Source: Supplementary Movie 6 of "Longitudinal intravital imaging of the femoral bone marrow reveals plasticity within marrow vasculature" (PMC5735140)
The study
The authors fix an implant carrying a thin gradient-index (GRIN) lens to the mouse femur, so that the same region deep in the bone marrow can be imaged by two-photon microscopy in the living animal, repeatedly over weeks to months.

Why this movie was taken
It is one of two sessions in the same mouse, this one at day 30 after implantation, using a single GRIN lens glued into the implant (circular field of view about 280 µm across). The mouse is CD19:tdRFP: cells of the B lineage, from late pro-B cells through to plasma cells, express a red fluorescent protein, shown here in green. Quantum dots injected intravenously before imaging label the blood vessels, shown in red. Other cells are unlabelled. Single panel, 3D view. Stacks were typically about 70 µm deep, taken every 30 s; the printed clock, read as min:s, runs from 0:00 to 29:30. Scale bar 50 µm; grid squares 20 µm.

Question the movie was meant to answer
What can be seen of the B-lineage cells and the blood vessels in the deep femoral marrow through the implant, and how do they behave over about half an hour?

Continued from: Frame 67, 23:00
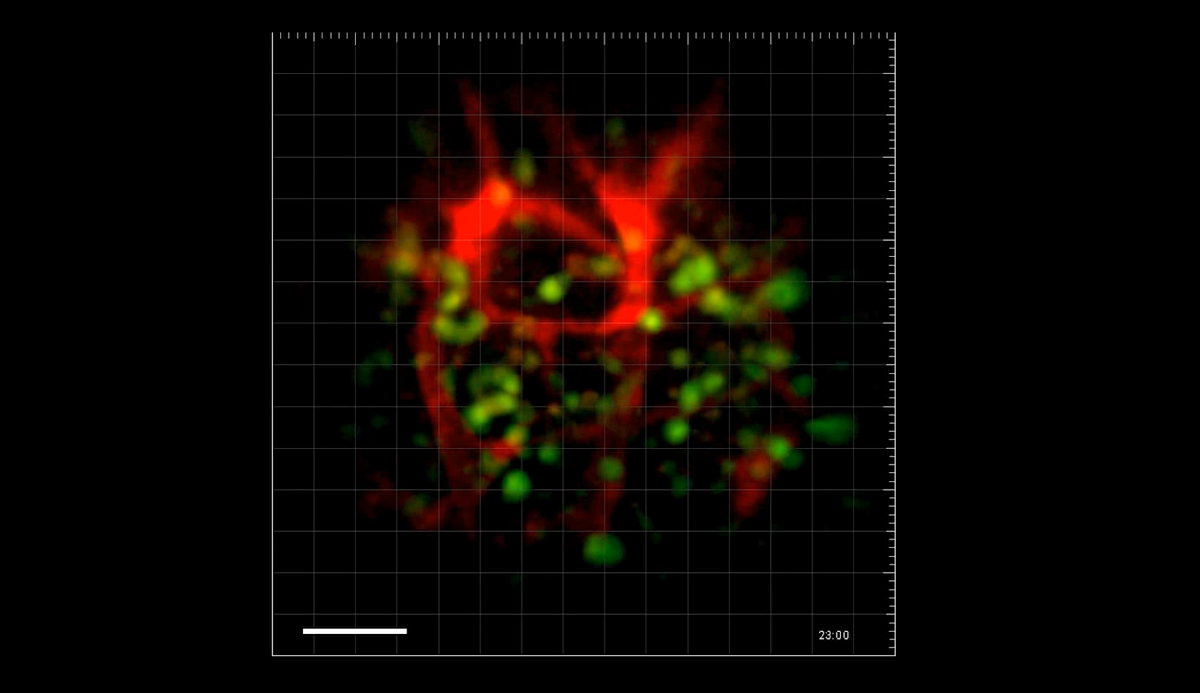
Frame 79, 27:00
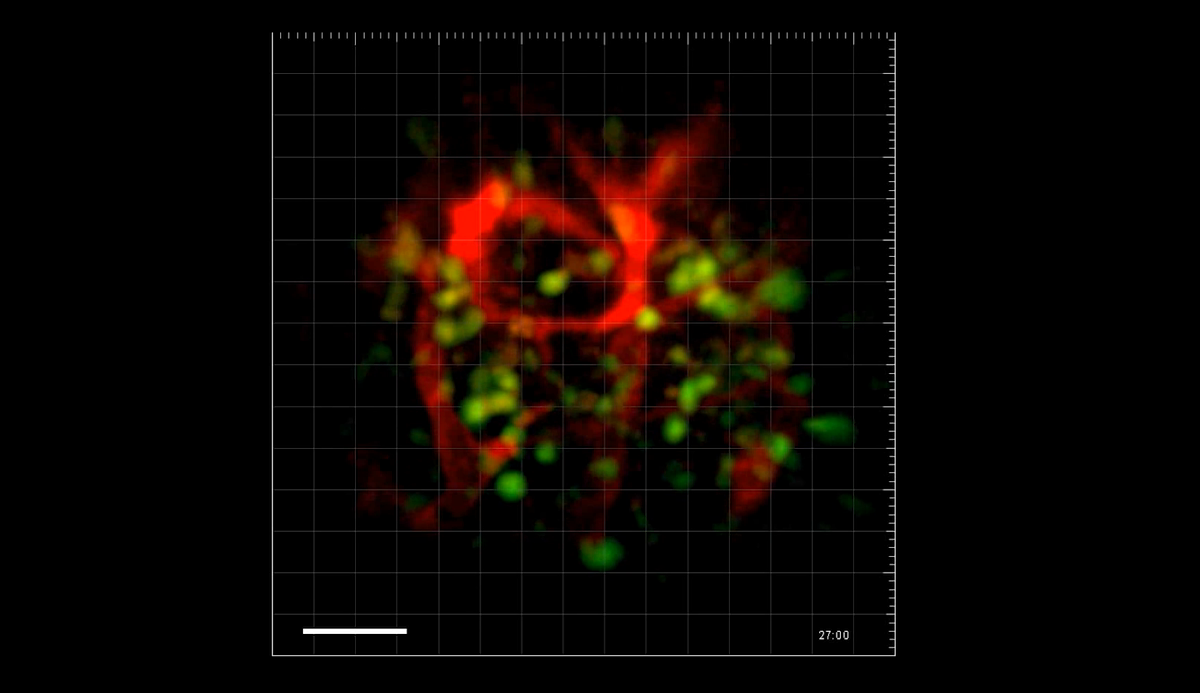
One route through the vessel bed loses its plasma while the network around it holds. The narrow branch from the loop's upper left junction is still filled at 23:30, mostly gone by 24:30 and nearly invisible at 27:00. Its neighbours stay labelled, so local flow cessation or plugging by blood cells is more likely than regression, though slight depth drift may contribute. Its perfusion is intermittent.

The tdRFP cell over the upper right junction stretches from 24:00 and its centre moves about 9 µm along the vessel between 23:00 and 26:00. That pace, about 3 µm/min, matches its earlier approach from the parenchyma and suits an adherent cell crawling along the wall, inside or outside; persistence against flow argues against a free cell. The cell that slipped off the upper arc reappears more clearly at its inner edge by 25:00, so it did not leave with the blood.

The central cell's bright body extends into its dim lobe around 24:30–25:30, then becomes compact, favouring a protrusion over a neighbour. It advances only about 3 µm, and the junction cell stays beside its vessel. The lowest bright cell is two-lobed again and lies about 7 µm farther from the loop than at 15:00, against the field's slow drift; two overlapping cells could mimic this. The crescent left of the loop loses its even outline again.

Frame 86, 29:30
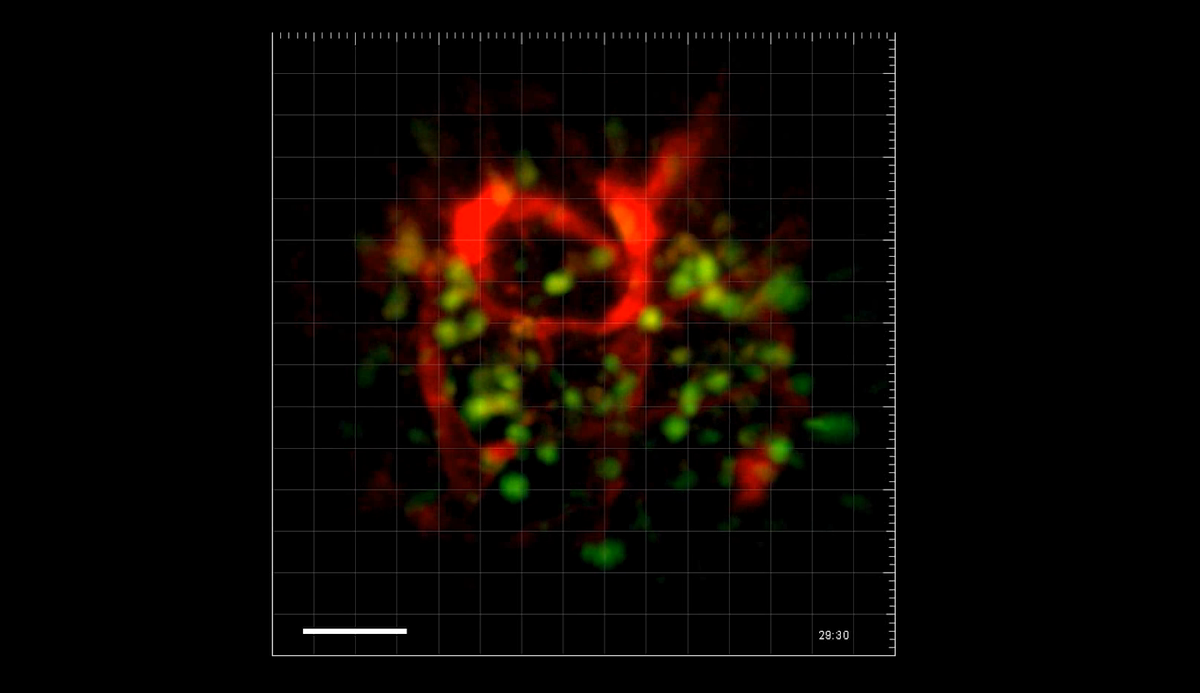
In the final minutes, plasma content changes again within the persistent vessel network. The branch running up and left from the upper right junction, already weaker at 28:00, loses most of its outer length by 29:00, leaving a broad filled stump. Such a cut-off beside a full junction fits blocked or diverted flow better than regression, though a depth shift could hide the outer part. The link from the long left vessel to the lower left curved vessel also fades by 29:30.

Right of the lower vessels, two touching tdRFP cells separate by 29:30. The upper one moves about 5 µm relative to its neighbour, probably crawling slowly. The cell over the upper right junction stays elongated but advances no further, so it has paused on or in the vessel rather than being carried off. The central and junction cells hold their sites apart from shared drift.

Over half an hour, most B-lineage cells were retained, with local shape changes and short displacements. A few small or pale ones covered 10–20 µm, two of them coming to overlie vessels, while perfusion varied within minutes. No entry into blood was demonstrated, and residence beyond this session remains untested.

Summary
Blood and B-lineage cells share this marrow but changed on different scales: perfusion varied within minutes, while most cells stayed within several micrometres of their starting sites. The vessels, probably sinusoids, kept their layout. Plasma crept along the cross-connection below the central loop, filled it by 2:00 and persisted there, dimmer, to 29:30. The narrow branch from the upper left junction was intermittent: filled at 1:30, faded by 10:00, refilled at 11:00, dipped at 21:00 and mostly lost by 24:30. A branch from the upper right junction was cut back to a stump by 29:00. Switching flow or packed blood cells explain this better than remodelling, though depth shifts may contribute.

Most tdRFP cells only changed shape. The central cell ended about 5 µm from its start, some of it shared drift of about 3 µm, and the round junction cell about 2 µm. The lowest bright cell became two-lobed at 16:00 and its centre later shifted about 7 µm, unless a second cell lay beside it. A few cells travelled: one near the lower edge at about 8 µm/min in the first 90 seconds, one onto the upper arc, and one onto the upper right junction. Retention of the rest by stroma or matrix is likely but unlabelled here.

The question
The movie answers this partly. At day 30, single B-lineage cells, clusters and a perfused vessel network can all be followed for half an hour. Frames 0:00, 11:00 and 29:30 show the same loop with the same central and junction cells, so retention of these cells and stable vessel layout are clear. Comparing 0:00, 2:00, 10:30, 11:00 and 29:30 shows changing plasma filling. Motility of a minority is supported: the cell near the lower edge stretches and crosses between neighbours from 0:00 to 1:30, and the cell at the upper right junction moves about 20 µm in all between 15:00 and 26:00, though overlap or depth could mimic part of this. Entry into blood, B-cell stage and vessel type are not resolved, and one session cannot show long-term residence.

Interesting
1. Individual branches gain and lose plasma while neighbours stay filled (1:30, 10:30, 11:00, 21:00, 29:30). This could mean intermittent perfusion, perhaps by transient blood-cell plugging. I am fairly confident that filling changes, less so of the cause. Labelled erythrocytes, fast line scans and an endothelial reporter would separate stopped flow from plugging and focus shift.

2. The round tdRFP cell beside the loop's lower right corner stays put while plasma beside it changes (0:00 to 29:30). It could occupy a perivascular niche. Its stability is clear; true contact and niche retention are uncertain. Endothelial and CXCL12-reporter labels, a plasma-cell marker and CXCR4 blockade would test this.

3. A tdRFP cell leaves the side of a pale cell, comes to overlie the upper right junction (15:00 to 19:00), then stretches about 9 µm along the vessel (23:00 to 26:00) and stops. It may be crawling on the wall or partway into the lumen. The movement is fairly clear; its side of the wall is not, and a hidden neighbour could account for its first appearance. Optical sections with labelled endothelium and single-cell photoconversion would locate and track it.

